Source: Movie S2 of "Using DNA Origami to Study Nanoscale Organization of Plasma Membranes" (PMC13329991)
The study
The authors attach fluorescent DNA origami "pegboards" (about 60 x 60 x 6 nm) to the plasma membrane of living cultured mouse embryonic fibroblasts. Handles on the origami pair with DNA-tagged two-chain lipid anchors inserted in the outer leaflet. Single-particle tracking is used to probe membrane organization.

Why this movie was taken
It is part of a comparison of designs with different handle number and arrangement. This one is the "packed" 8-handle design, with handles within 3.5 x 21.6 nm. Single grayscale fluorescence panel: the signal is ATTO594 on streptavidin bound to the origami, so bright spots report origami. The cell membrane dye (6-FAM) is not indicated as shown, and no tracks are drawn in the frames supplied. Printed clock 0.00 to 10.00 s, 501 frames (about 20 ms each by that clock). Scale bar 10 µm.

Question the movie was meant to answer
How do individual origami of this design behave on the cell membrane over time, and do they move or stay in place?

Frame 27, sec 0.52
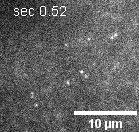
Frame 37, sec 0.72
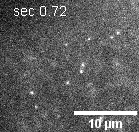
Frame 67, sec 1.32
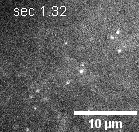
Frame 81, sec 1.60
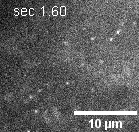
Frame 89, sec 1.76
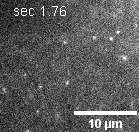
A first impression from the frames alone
One plate dwells, hops and returns near its starting place, as hop diffusion would. Seen in frames: in nine sampled frames from 2.28 to 3.70 s the plate stays inside a region about 0.2–0.3 µm across. It then shifts about 0.5 µm in 0.14 s and about 0.7 µm in the next 0.28 s. From 4.12 to 4.56 s it rests within about 0.1 µm, almost where it was at 0.28–0.56 s, and then moves to further resting places. Diffusion at 0.05 µm²/s would give about 0.5 µm rms displacement in 1.4 s, so the long dwell looks too tight and the hops too large for one constant diffusion coefficient. This weakens the summary's view that pauses and slips of slow plates need no traps. Inference: a plate with several anchors may be caught for about a second at discrete membrane sites. In other cells actin-based compartments hold single lipids far more briefly; several coupled anchors could lengthen the dwell.

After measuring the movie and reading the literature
DNA plate lingers, then moves on across membrane
One DNA plate on a living cell stayed for about 1.6 seconds inside a membrane patch roughly a quarter of a micrometre wide before wandering off, which one steady rate of random motion does not explain; the paper already describes such stop-and-go motion for another plate design.

First, what failed or could not be tested. The cause of the stop, a role for actin and a role for anchor number cannot be tested with this movie. The third resting period is not distinguishable from free diffusion (P 0.065-0.105), and the return to the first site is not special: 29% of Brownian tracks make some return that close. Five of the seven mobile long tracks in this movie show no over-tight stay.

What is seen is one plate, followed through frames 1-300 with 289 positions and found again by a second tracker. From frame 105 to 186 it stayed within an rms radius of 0.082 µm, then wandered 0.42 µm out and 0.61 µm back in ordinary steps over about 20 frames, ending 24 nm from its first resting place. Brightness was steady and no rival spot was close, so a swap of plates is unlikely.

The long stay is too tight for one diffusion coefficient. At the best value, 0.066 µm²/s, 0.02% of simulated tracks are as tight, and none of 5,000 also made the hop; slower values lose the hop. Spots of matching brightness placed in the real movie and tracked the same way agreed: none of 40 free ones came close, while caged ones did. A well model is preferred in two of the three resting periods, and the stretches between and after look free. Inside the long stay the plate moves at about its free rate, so it looks held within a patch rather than glued. That it is a corral is inference, and the authors' finding that latrunculin leaves step-angle anisotropy unchanged for 72-handle plates gives it no support.

Over-tight stays occur in 15 of 21 uncrowded tracks in the spread movie and 12 of 20 in the 72-handle movie, against 2 of 7 here, one weak. With one movie per design I claim no difference.

The paper reports the core result: diffusion-confinement cycles for 72-handle plates, mean confined time 0.76 s, confined packed tracks in Figs 1, 2 and S3, and hopping between actin compartments as a possible reason that designs differ. Second-scale arrest is also known for small CD59 clusters and for PrP and Thy1. What is left is one packed plate held long in a rather wide patch; subtrack analysis of the authors' 13,648 diffusive packed tracks would show how common that is.

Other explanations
1. One constant D: rejected for this track. About 3%.
2. Exchange of plates at 3.70-4.12 s: continuous track, steady brightness, no close rival spot. About 3%. It would not remove dwell B.
3. Drift or tracker bias: a still spot held 0.053 µm rms over frames 110-248; implants behave as they should. Under 2%.
4. Sticking to nanodomains through several anchors (the authors' main model): about 35%. Weakened by motion inside the dwell and a patch wide against their mean radius of 48 nm; not excluded.
5. Intermittent contact with glass or matrix: about 12%, untested; the authors saw no origami tracks on cells without lipid anchors.
6. A remembered, reused site: not supported. P = 0.0004 had the two windows been named beforehand, but any return within 30 nm after a 0.35 µm excursion occurs in 29% of Brownian tracks (19% within 20 nm), and dwell C itself is not significant.

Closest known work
Nearest: PMC13329991 (source, opened): same probe family, cell type and stop-and-go motion; differs in using 72 handles for subtracks and in smaller radii.
PMC5691105 (opened, passages): PrP and Thy1 show repeated temporary arrest, observed 0.28-0.70 s, in areas of 24.2 and 3.5 nm; it also summarises clusters of about five CD59 arresting for 0.57 s in about 50 nm, actin-dependent, alternating with 1.2 s of slow diffusion. Same: second-scale stop-and-go of outer-leaflet objects. Differs: natural proteins, tighter arrest.
PMC12597221 (opened, passages): phospholipid analog in PtK2, 100-110 nm compartments, 8-10 ms. Much briefer.
PMC6226389 (opened, passages): harmonic-well hidden Markov model, gold-tagged GM1 in model membranes, 18 nm traps, 24 ms, revisits within 30 nm. No cell.
PMC5500227: abstract only, actin meshwork confining membrane proteins.
Left as new: one long, wide dwell of a packed 8-handle plate.

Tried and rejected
Repeated frames: none. Plate swap, drift, brightness change: rejected. Tracker bias: rejected by implants. Crowding in S3 and S4: rejected.
Went against the claim: two-D switch only marginal; dwell C not significant; site return common under Brownian motion; almost no spots at the sites after frame 301; 5 of 7 mobile long packed tracks show no over-tight stay; second packed case has 18 of 72 points missing and a crowded start.
Not run: actin disruption (no movie), tracking of S1, comparison of dwell times between designs (one movie each).

